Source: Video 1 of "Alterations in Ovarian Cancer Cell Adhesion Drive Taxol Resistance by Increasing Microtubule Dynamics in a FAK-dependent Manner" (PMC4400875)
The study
The authors isolate Taxol-resistant populations from the human ovarian cancer lines SKOV3 and OVCAR3 by repeated exposure to Taxol, and compare them with the parental lines for drug response, microtubule behaviour and adhesion to the extracellular matrix.

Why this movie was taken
It is an example of the live-cell recordings used to track microtubules without a perturbing drug. It shows parental SKOV3 cells; a companion video shows Taxol-resistant SKOV3 cells. Cells were transfected with fluorescent EB3 (red; called mCherry-EB3 in the legends, mApple-EB3 in the methods), which binds the growing plus ends of microtubules. Single panel, widefield epifluorescence, 100x oil lens, 37°C. The methods give 1 frame per second for 2 min, but this file has 61 frames, so the interval or length shown is uncertain. No clock or scale bar is visible.

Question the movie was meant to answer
How do the EB3-marked microtubule ends behave in a parental cell, in number, position and movement over time?

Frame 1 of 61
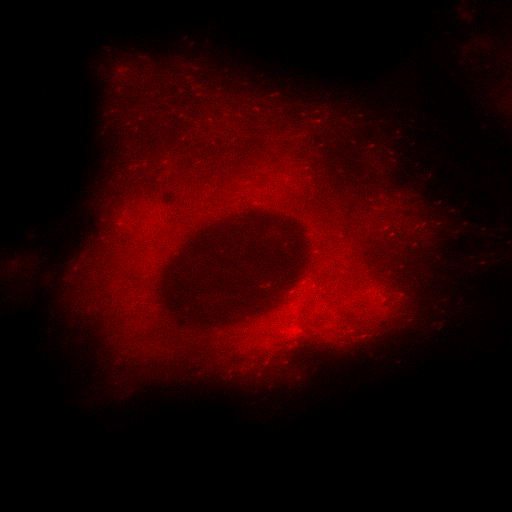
This SKOV3 ovarian cancer cell is in interphase, with many microtubules apparently growing at once. Microtubules are hollow tubulin polymers that usually radiate from the centrosome with their plus ends toward the cell edge. Each plus end switches between growth and shrinkage. EB3 binds the newly added tubulin near a growing end, where GTP has not been fully processed, and lets go as that lattice matures, so it marks growing ends as short comets and leaves pausing or shrinking ends dark. Taxol stabilises the polymer and suppresses these dynamics, so the movie asks how plus ends behave in the parental, drug-sensitive line, as a baseline for resistant cells.

Here, well over a hundred EB3 spots, some elongated, dot the cell, most clearly in the thin outer cytoplasm and out into the faint margins, so growing ends reach the periphery. The diffuse signal is mostly unbound EB3, strongest where the cell is thick around the nucleus, and this haze probably hides comets there. The intact oval nucleus largely excludes EB3; the few spots across it probably sit on microtubules passing above or below. A brighter patch just outside the nucleus, beside one of its long flanks and with spots around it, could be the centrosome, but a single frame cannot show whether comets emerge from it, nor their direction or speed.

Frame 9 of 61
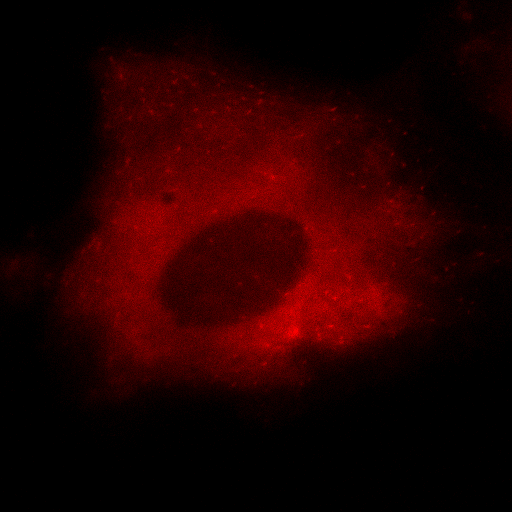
The plus ends keep growing while the cell holds its shape, so the array remodels inside a nearly stationary cell. The growth is ordered: of about 135 comets that can be followed here, roughly two-thirds move away from the bright patch and fewer than a tenth move toward it, the rest running sideways. EB3 molecules probably bind fresh lattice ahead and leave the ageing lattice behind, so a comet advances while the polymer beneath it need not slide. A comet that disappears may mark an end that has paused or begun shrinking, but it could also have left focus.

Two spots over the nucleus travel steadily away from its margin near the patch, the leading one covering about a seventh of the nuclear length. This supports growth on microtubules above or below the nucleus. Another comet moves outward toward the nucleus's opposite margin, so all three fit one fan of microtubules. The patch stays put at the hub of that fan, as a centrosome would, though few comets can be traced right back to it. Radial order alone does not prove they began there: in 3T3 fibroblasts many non-centrosomal microtubules also grow toward the edge (PMC6698575).

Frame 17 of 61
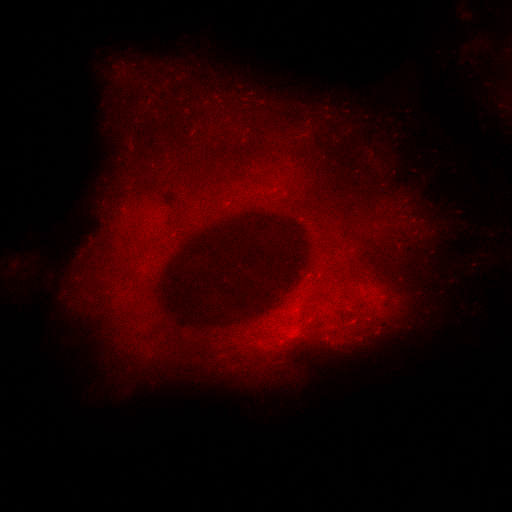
Individual microtubules keep elongating in several directions, each at a nearly constant pace. One EB3 comet over the nucleus keeps creeping away from the bright patch, and another crossing the opposite nuclear margin moves outward, each covering roughly a tenth of the nuclear length. The second comet over the nucleus has become faint but still advances, covering about an eighth. Similar steps suggest similar tubulin addition rates, although widefield shows only movement within the focal plane, and the fainter end may be tilting out of it.

A further comet, beyond the opposite margin, travels inward toward the nucleus and slightly along it, at a similar or somewhat faster pace. It grows toward the side where the patch lies, against the outward majority, so growth is not purely radial: this microtubule may curve round the nucleus, or may have been nucleated away from the centrosome, for example at the Golgi, as known in other cells.

Comets still populate the cell edge in shifting positions, so growth continues without any visible edge advance. The patch stays put but its core becomes less compact and fainter, perhaps through changing comet overlap or focus, leaving its identity as the centrosome open.

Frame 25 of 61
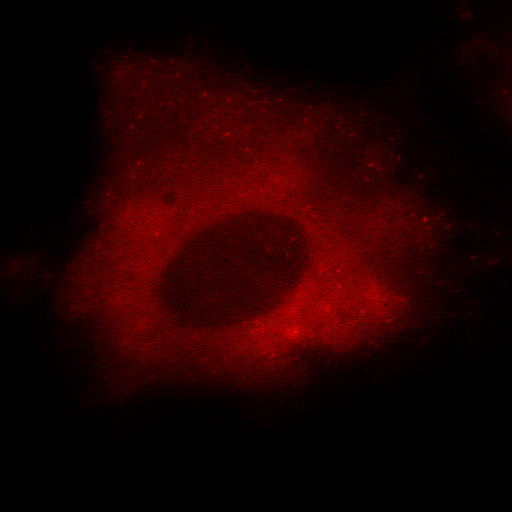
Plus ends keep growing even when their comets fade from view. The EB3 comet crossing the nucleus away from the bright patch is clear through frame 21, then dims sharply, yet a faint trace continues along the same line at the same pace through frame 25. An end that had stopped or begun to shrink would not keep advancing, so this dimming more likely reflects a microtubule dipping out of focus or carrying less EB3. The second comet over the nucleus also persists only as a faint trace.

Within a few frames, three other spots appear over the nuclear end nearer the patch, probably growing ends on other microtubules passing above or below it. Across the opposite margin, the outward-moving comet goes on at its earlier pace.

The patch regains a compact core in the same place, so its earlier fading was reversible. Around it, several comets become traceable within a short distance and move off on different sides, which favours a lasting structure such as the centrosome, although the haze hides their exact starting points. Comets remain at the periphery, and the cell edge and nucleus hold still.

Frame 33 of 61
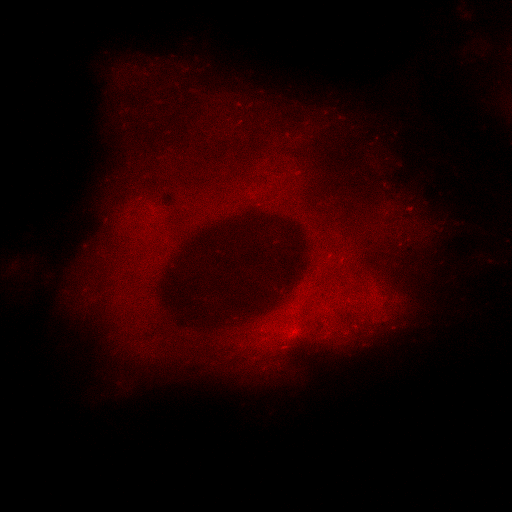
Plus ends growing in opposing directions share the region around the nucleus, within an array that otherwise points mostly away from the bright patch. The long-running comet over the nucleus brightens again on its old line by frame 28, then is lost after frame 30, so it grew over about two-fifths of the nuclear length. The second comet, also dim for a while, sharpens again farther along its course. Both recoveries show that loss of a comet here need not mean loss of growth.

Of the three EB3 spots over the nuclear end nearer the patch, one creeps toward the nuclear interior by about a ninth of the nuclear length. A second moves more slowly toward the margin that faces the patch and is still faintly traceable at frame 33. Only the third is lost within a few frames, so runs differ in length, or some ends leave focus sooner.

Just outside that end, another comet advances in the general direction away from the patch. It could have grown from a centrosome there, whereas the one heading toward the patch side requires a curved microtubule or another nucleation site.

Beyond the nuclear margin opposite the patch, a comet also moves outward. The patch dims briefly around frames 29 to 31 and recovers without moving. The cell edge barely moves, and comets still reach it.

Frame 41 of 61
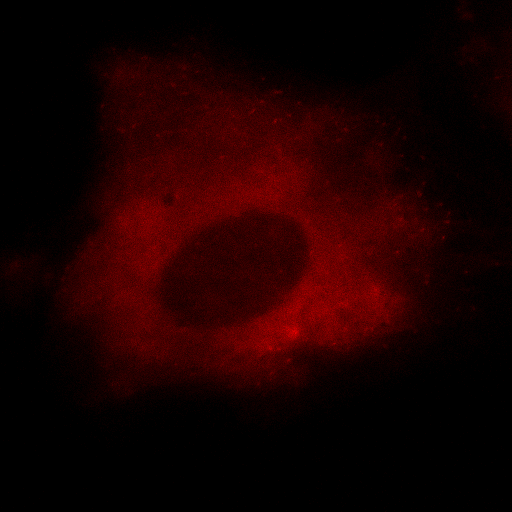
Plus ends reach the cell margin and keep growing there, while others are still crossing deeper parts of the cell. On the flank beyond the nuclear end nearer the patch, many EB3 comets move outward and gather near the faint edge without pushing it forward. This suits growth that explores the cortex rather than driving protrusion. In myoblasts, most ends meeting the cortex stop growing and are held there in brief phases of growth and shrinkage (PMC1971230); such held ends would be largely invisible here.

The comet creeping inward over the nucleus covers about another tenth of the nuclear length at its earlier pace, stays traceable to frame 40, then fades. Two older runs also continue: one microtubule keeps growing slowly toward the margin facing the patch, and the second of the comets seen over the nucleus at the start reaches the opposite margin by about frame 41, after covering nearly half the nuclear length. Single growth runs here can therefore be long.

Two comets just outside the nearer end dim together at frame 36 and leave only faint traces, which looks more like a shared change of depth than two independent stops. Another spot then appears at the margin and creeps along it, as if the nucleus guides or deflects its microtubule. The patch again stays in place.

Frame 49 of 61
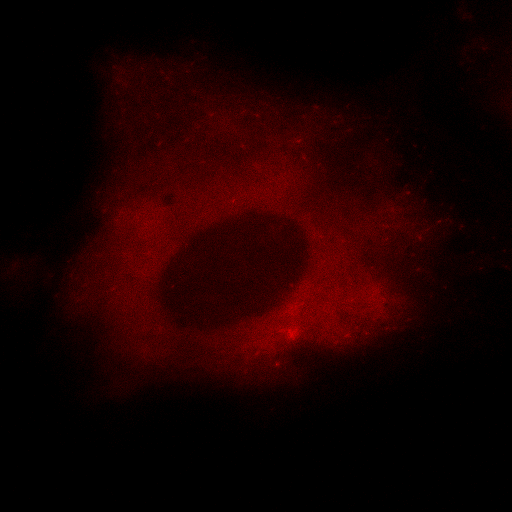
Microtubules crossing the nucleus grow in opposite directions at once, so this part of the array is mixed, although across the cell about six in ten comets still move away from the bright patch and only about one in ten toward it. The EB3 comet already moving slowly toward the margin that faces the patch creeps on by about a ninth of the nuclear length. At the nuclear end farther from the patch, another becomes clear and moves outward, somewhat faster and over a slightly longer distance. Their directed steps suggest plus ends adding tubulin above or below the nucleus, while the unequal distances may reflect different growth rates or tilt out of the focal plane.

A third comet enters over the nucleus from another part of its margin, then is lost by frame 49, through stopping or defocus. Just outside the nucleus, a fourth becomes clearer as it moves outward.

The patch blurs and recovers without moving, which still suits a centrosome, but growth toward it requires curved microtubules or other nucleation sites. Comets continue to populate the flank and its faint margin, while the nucleus and cell edge hold still: growth persists without visible protrusion.

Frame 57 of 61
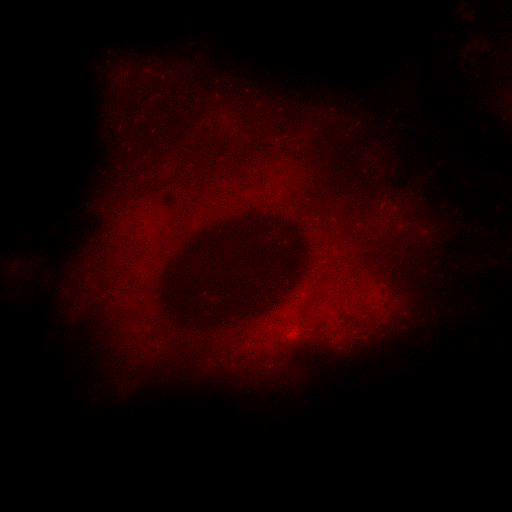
Plus ends grow on past the nucleus while new ones come into view over it, so growth runs overlap in time. The EB3 comet that has been approaching the margin facing the bright patch crosses it by about frame 52 and keeps advancing in the cytoplasm beyond, dimmer against the thicker haze. The comet at the opposite, farther end of the nucleus likewise passes the margin at about frame 53 and continues outward, faintly, to frame 57. Neither end stopped at the nuclear margin, so the nucleus is no barrier to these microtubules, which probably run over or under it.

A new comet moves inward over the nuclear end nearer the patch from frame 53, covering roughly a sixteenth of the nuclear length by frame 57. Over the farther half, one comet appears by frame 54 and drifts toward the nuclear interior, and a second joins it at frame 56. The pair is clear at frame 57, but the second has been visible too briefly to give a firm direction.

The patch brightens to a compact core in place. Comets still dot the periphery while the cell edge holds still; fewer are visible at one faint margin, probably because the EB3 signal has bleached, or through defocus.

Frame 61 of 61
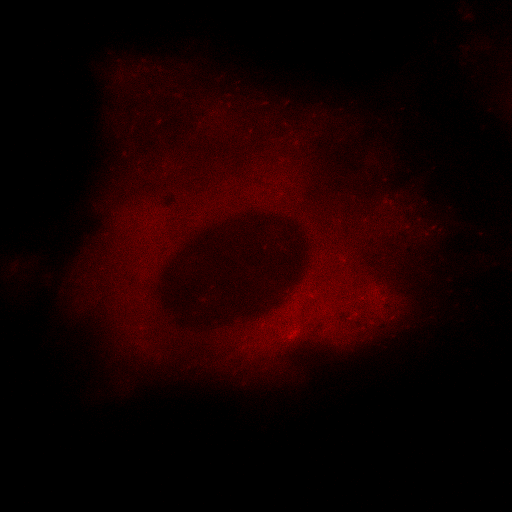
Two microtubules crossing the nucleus grow in opposite directions beside each other, which settles the close EB3 pair left unresolved at frame 57. One comet creeps inward along the nucleus and the other toward the nuclear end farther from the bright patch, covering about a fifteenth and a twentieth of the nuclear length. Their similar, steady steps suggest similar tubulin addition rates on an array of mixed orientation, rather than jointly drifting spots.

Beyond the nuclear margin on the patch side, the comet that had crossed the nucleus keeps growing outward, having covered well over two-fifths of the nuclear length since it first became clear. Another comet, still over the nucleus, approaches that same margin. Over the nuclear end nearer the patch, a few spots crowd together and one moves steadily across, again toward the patch side.

The patch stays put but ends more elongated, so centrosome remains likely, because most growth fans out around it, but unproven. To the last frame, comets populate an edge that does not advance: this parental cell keeps many plus ends growing in staggered runs, some lasting 30 to 40 frames. Shrinkage stays unseen, and the uncertain interval prevents absolute growth rates.

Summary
Growing microtubules constantly renew the interphase array of this parental SKOV3 cell. EB3 binds fresh lattice at each growing plus end and leaves as that lattice matures, so a comet advances while the polymer behind it need not slide. Well over a hundred comets are visible in frame 1, densest in the thin cytoplasm and faint margins, and the periphery still carries many in frame 61. Growth is mainly radial: throughout, about six to seven in ten tracked ends move away from a bright perinuclear patch and about one in ten or fewer toward it. The patch holds its position while its core fades and recovers, and is probably the centrosome. Tracked ends typically cover about a tenth of the nuclear length in eight frames, at an unchanging pace. Some runs are long: comets crossing the nucleus are followed through frames 1–30, about 4–41 and about 22–61, each covering around two-fifths to half the nuclear length and sometimes dimming on the way. Over the nucleus a minority grows in opposing directions (frames 33, 49 and 57–61). Nucleus and cell edge barely move, so the microtubules remodel without visible protrusion. The interval is uncertain, so times remain in frames.

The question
The movie answers the question largely, except for absolute rates. On number, more than a hundred ends grow at once; fewer stand out later, but the EB3 signal falls by nearly 40%, and that loss accounts for most of the fall in visible comets, so no real decline is shown. On position, ends lie from the nuclear region to the extreme margin, with the periphery populated throughout (frames 1, 17, 33, 49, 61). On movement, ends make steady, directed runs of unequal length, mostly outward from the patch, with a minority sideways or inward; near the edge, about half head toward it and half run along it, almost none away. Absolute speeds, true lifetimes and shrinkage cannot be read, because the interval is uncertain, ends leave focus and shrinking polymer is dark. One parental cell cannot show how resistant cells differ.

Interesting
1. Most ends fan out around the patch, yet neighbouring ends over the nucleus grow in opposite directions (frames 57–61). The minority may be curved or non-centrosomal microtubules, perhaps Golgi-nucleated. I am confident of the directions, but not the cause: radial order need not mean centrosomal origin, since in 3T3 fibroblasts few growth tracks start at the centrosome (PMC6698575). Three-dimensional EB3 imaging with centrosome and Golgi markers, then regrowth after nocodazole washout, would test this.

2. A comet over the nucleus dims sharply after frame 21 but reappears on the same line at frames 28–30, and another does much the same. Their microtubules probably changed depth rather than stopped, so counting each disappearance as a catastrophe would underestimate growth lifetimes. I am fairly confident that each is one end, less so of the reason. Fast z-stacks, with labelled tubulin to show pauses and shrinkage, would test it.

3. The bright patch stays put while its core repeatedly fades and recovers. Bursts of nucleation at a centrosome could do this; so could focus changes or overlapping comets. The fluctuation is clear, its cause a guess. Co-imaging a centrin or γ-tubulin marker with z-stacks would separate these.

4. Ends keep reaching an edge that does not advance. They might serve adhesion turnover or delivery rather than protrusion; I hold this weakly, because the movie is short and the faint edge hard to trace. Imaging EB3 with paxillin and a membrane marker for longer would test it.

